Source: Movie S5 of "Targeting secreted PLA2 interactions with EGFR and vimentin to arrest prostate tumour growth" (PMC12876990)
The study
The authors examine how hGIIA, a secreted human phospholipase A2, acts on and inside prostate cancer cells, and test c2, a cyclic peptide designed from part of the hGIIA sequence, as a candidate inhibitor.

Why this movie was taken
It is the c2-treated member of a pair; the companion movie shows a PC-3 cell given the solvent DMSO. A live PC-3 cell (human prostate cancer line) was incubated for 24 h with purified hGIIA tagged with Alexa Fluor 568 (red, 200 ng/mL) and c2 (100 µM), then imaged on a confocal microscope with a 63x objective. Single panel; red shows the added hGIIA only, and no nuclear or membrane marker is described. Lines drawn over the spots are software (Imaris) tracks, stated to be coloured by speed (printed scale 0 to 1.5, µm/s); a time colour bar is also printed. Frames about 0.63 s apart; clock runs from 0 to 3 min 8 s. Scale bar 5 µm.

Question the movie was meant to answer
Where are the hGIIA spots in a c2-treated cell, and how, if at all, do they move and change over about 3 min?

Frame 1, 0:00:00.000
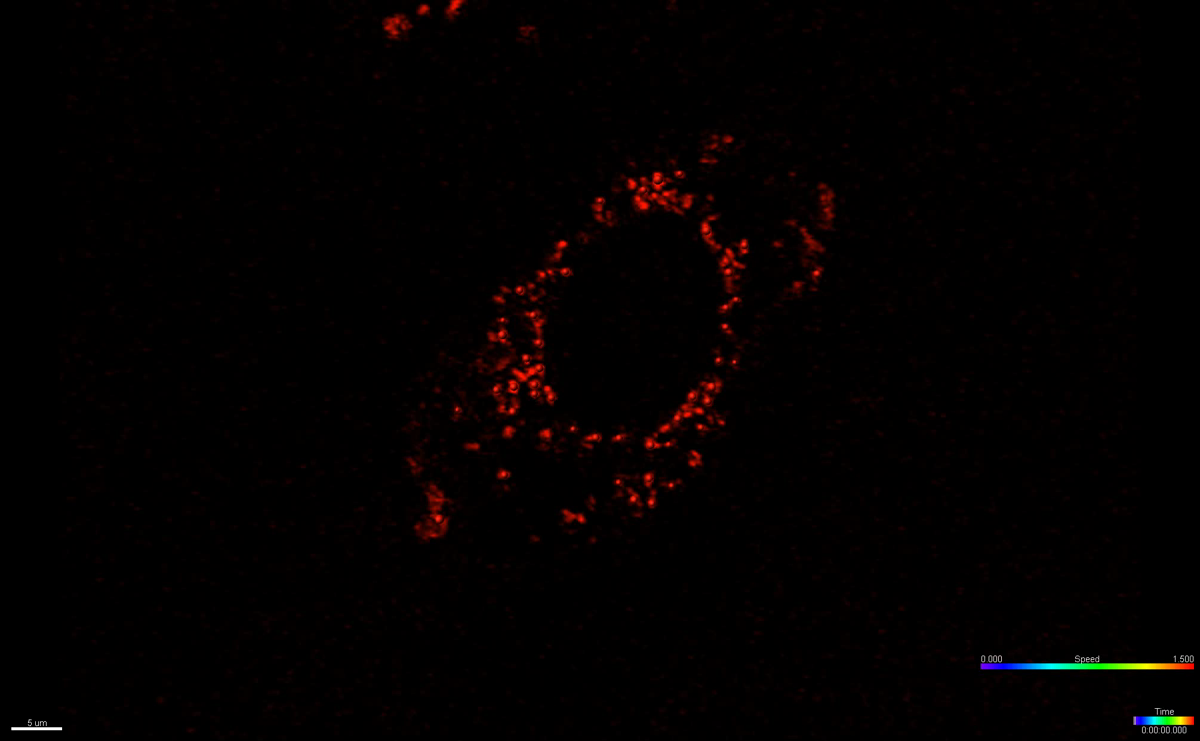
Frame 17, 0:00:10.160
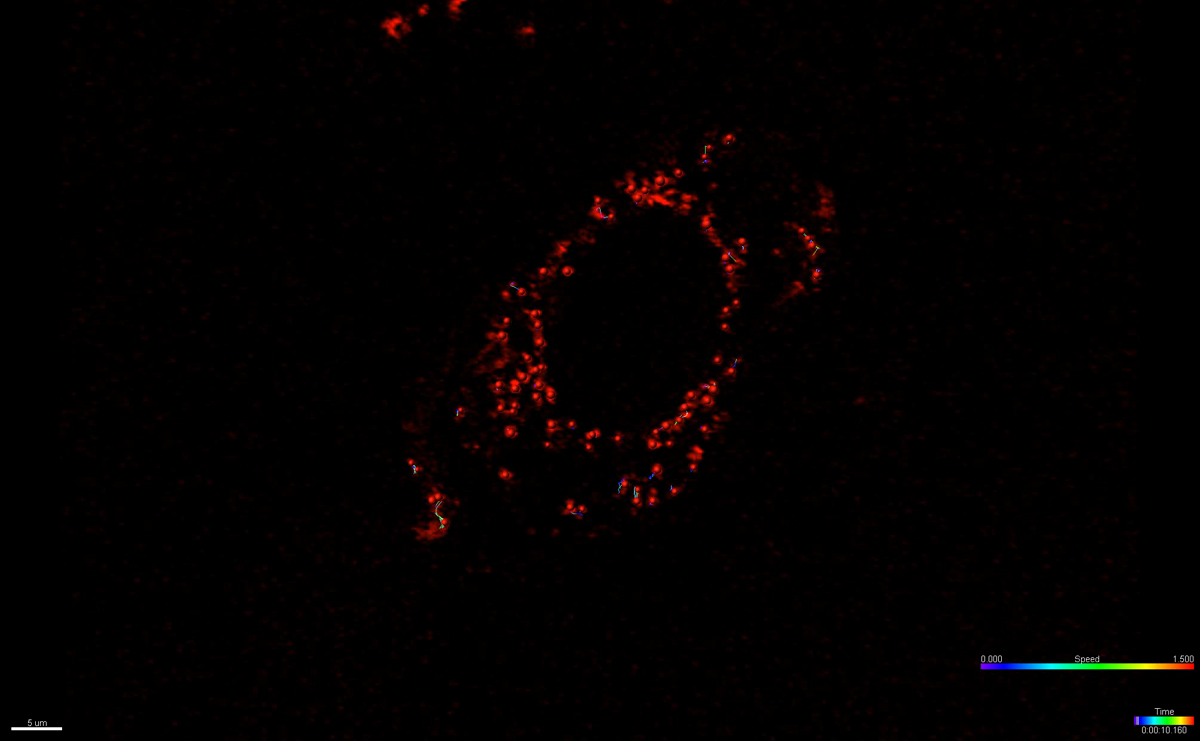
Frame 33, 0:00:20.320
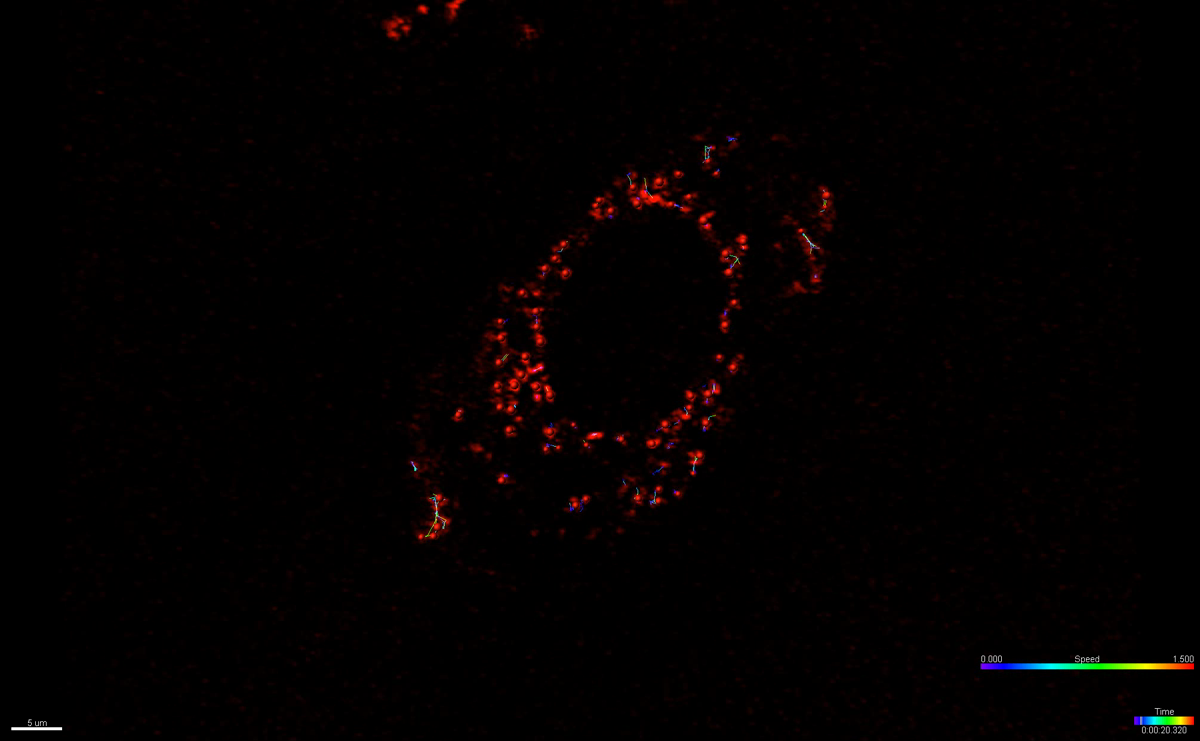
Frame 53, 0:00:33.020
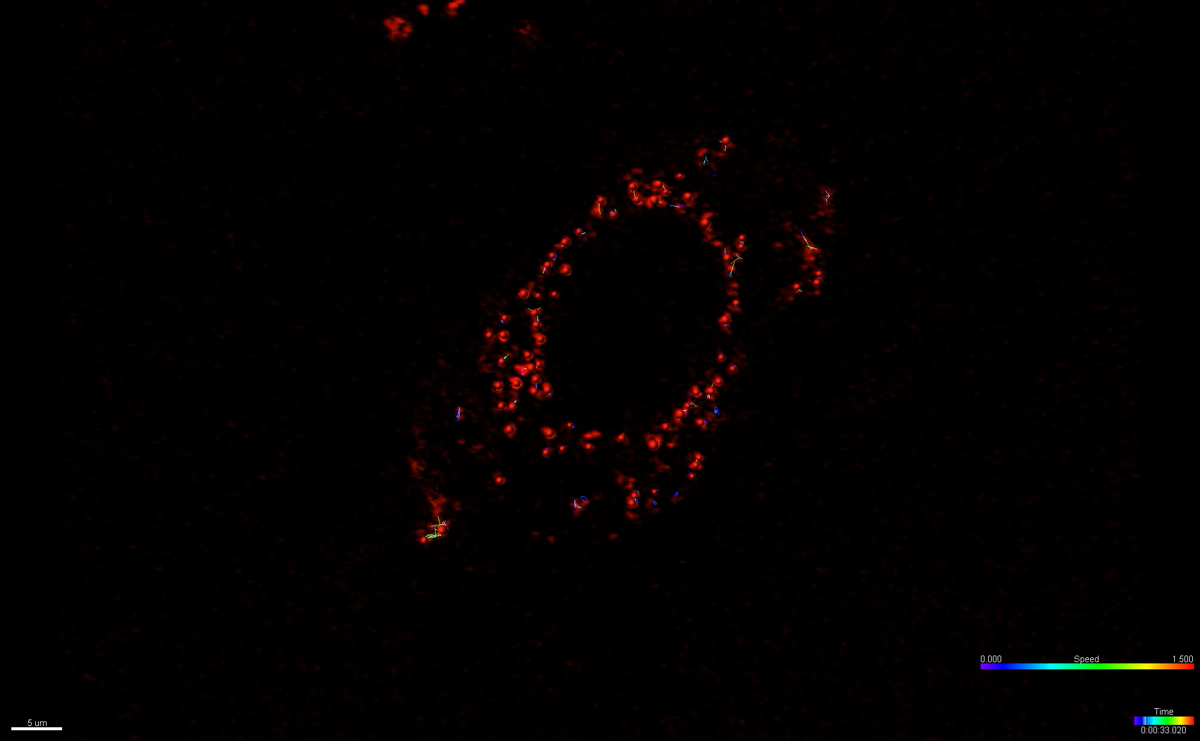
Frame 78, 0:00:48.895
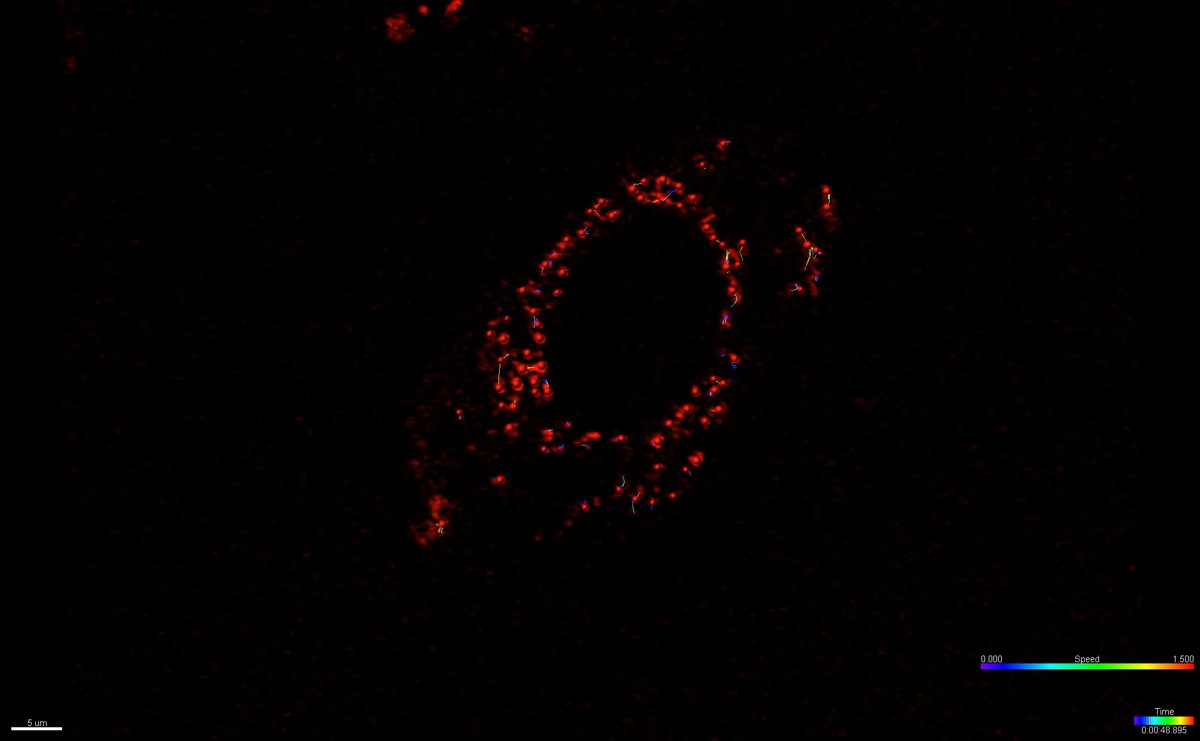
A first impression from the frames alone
Cargo is more restrained with c2, the opposite of what simple release from vimentin would predict. Measured in the notes: after 10 s about 64% of spots still have a spot within 0.5 µm here (chance 9%), against about 26% in the DMSO cell (chance 6%). Reported elsewhere: c2 disrupts hGIIA-vimentin binding and slows trafficking, while vimentin-bound hGIIA vesicles are the slower ones. Inference: c2 may strengthen another restraint, or may alter the endolysosomes themselves. One untested idea is that 100 µM of a hydrophobic, possibly cationic peptide loads lysosomes and makes them cluster near the nucleus, independently of hGIIA. One cell per condition cannot separate drug effect from cell-to-cell variation.

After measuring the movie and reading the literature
Peptide c2 stalls enzyme-carrying vesicles near the nucleus
In the one c2-treated prostate cancer cell filmed, spots of taken-up hGIIA jiggle in place around the nucleus instead of travelling as in the one solvent-treated cell, and the source paper already reports this slowing, including in cells that lack vimentin.

No test of cause is possible from these movies: one cell per condition and no lysosome, microtubule or vimentin marker with c2. What can be checked is movement.

After 24 h with c2, hGIIA spots in this one PC-3 cell hardly travel. Without relying on the drawn tracks, I find 68% still have a spot within 0.5 µm after 10 s, against 27% in the one DMSO cell (local chance 11% and 5%). Chance-corrected, that is 64% and 23%, close to the first reader. Mean squared displacement at 10 s is 0.17 against 1.57 µm², while the median single-frame step is identical (0.139 µm) and track speed nearly so. The vesicles jiggle but do not go anywhere. A detection-free correlation agrees (0.68 and 0.30), and the gap holds across brightness, radius and time.

Several results narrow this. Restraint is stronger in the perinuclear ring than at the tips (0.70 and 0.47), so 'throughout the cell' is too wide. Local tiles overlap between cells. An untreated PC-3 cell in Movie S1 sits in between, though its frame interval is not printed. I did not compare perinuclear spots alone, so position may explain part of the gap.

The paper supplies the population. It says displacement and speed fell in all lines, with movement 'almost completely stagnated' and 'predominantly perinuclear', citing this movie. Fig. 7e shows P<0.0001 in 4 of 4 lines, including vimentin-knockout DU145. That is the test the first reader proposed, in DU145 rather than PC-3. The authors conclude that c2 also suppresses vimentin-independent trafficking by an unidentified mechanism, and suggest EGFR/Rab5. Knockout alone lowers displacement, so vimentin is not merely a brake and the 'release should speed cargo' premise is weak.

Other work is mixed: losing vimentin disperses endolysosomes (PMC10505911), whereas aggregating it draws lysosomes to the nucleus (PMC6353089). Bundling may contribute where vimentin exists (inference) but cannot explain the knockout.

The idea not found in the paper is that c2 loads the endolysosomes. It is permitted: c2 has two naphthylalanines and one arginine, and its fluorescence overlaps hGIIA vesicles. Nothing tests it, and toxicity is more likely. I give it 15%.

Verdict: the observation is confirmed for this pair; vimentin-independent restraint rests on the paper's knockout, not on the movie; mechanism is untested. The finding is already reported and plotted, so interest is low. Next test: LAMP1 or dextran vesicles with c2 but no hGIIA, plus a scrambled peptide.

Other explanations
Shares are rough judgements of the main cause; none was tested here.
(1) Toxic stress, loss of motor transport or cell rounding, about 30%. For: cell area falls with 10 µM c2 at 1 h (Fig. 7c); apoptosis at 72 h with 100 µM. Against: vimentin-knockout cells are largely spared apoptosis (Fig. 7i) yet still slow (Fig. 7e).
(2) Vimentin bundling holds vesicles near the nucleus, about 25%. For: the paper reports bundling; withaferin A aggregates vimentin and brings lysosomes juxtanuclear (PMC6353089). Against: slowing persists without vimentin.
(3) Reduced EGFR/Rab5-driven trafficking, the authors' suggestion, about 15%. For: c2 blocks hGIIA binding to EGFR. Against: not tested.
(4) c2 loads and alters endolysosomes directly, about 15%. For: c2 is cyclo-(2-Nal)-Leu-Ser-(2-Nal)-Arg, hydrophobic with one Arg, and its autofluorescence colocalises with hGIIA in vesicles. Against: no lysosome marker; the paper calls the vesicles caveolin-1-positive; Arg stays charged, so weak-base trapping is not assured (inference); vesicles are smaller in PC-3 with c2 (Fig. 7f).
(5) Chance choice of these two cells as the whole explanation, about 10%: S1 is intermediate, but the paper plots the same direction in 4 of 4 lines.
(6) Display, overlay, crowding, drift or bleaching artefact, below 3%; other causes about 2%. Display thresholds do differ (background 0 in DMSO, noisy in c2), but noise would lower c2 persistence, not raise it.

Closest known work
Nearest: PMC12876990 (source, opened): same effect and apparently the same cells, n = 3, with vimentin-knockout test. Left as new: only the untested idea that c2 alters endolysosomes, and my measured detail that step size is unchanged while travel is lost.
PMC13222947 (same peptide, Kesonotide; opened): restates slowing; studies lipid droplets.
PMC6353089 (opened): vimentin ligand withaferin A aggregates vimentin and draws lysosomes to the nucleus in HEK293; different drug, no motility tracking in passages read.
PMC10505911 (opened): vimentin anchors perinuclear ER and endolysosomes; knockout disperses endolysosomes and makes ER more mobile, opposite to c2.
PMC8316374 (opened): SNX19 tethers endolysosomes to ER, lowering motility and keeping them perinuclear; same phenotype, different cause.
PMC4930482 (abstract in search only): perinuclear vesicle cloud is normally relatively immobile.
PMC5354416, PMC7290590 (abstracts in search only): lysosomotropic drugs accumulate in lysosomes; no c2.

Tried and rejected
Overlay lines as false spots: removed before detection, and the image correlation agrees. Crowding: local chance used; gap remains. Brightness: gap holds in 4 of 4 bins. Bleaching: c2 mean intensity falls 3.35 to 2.55, persistence stays flat. Drift: about 4 px or less in c2; large DMSO values reflect decorrelated content and are not readable as drift. First tracker run returned nothing and was redone. S2 rejected as matched control because of debris and cell line. Not run: location-matched perinuclear comparison. Cannot be run: motor, lysosome or vimentin mechanism (no markers with c2).

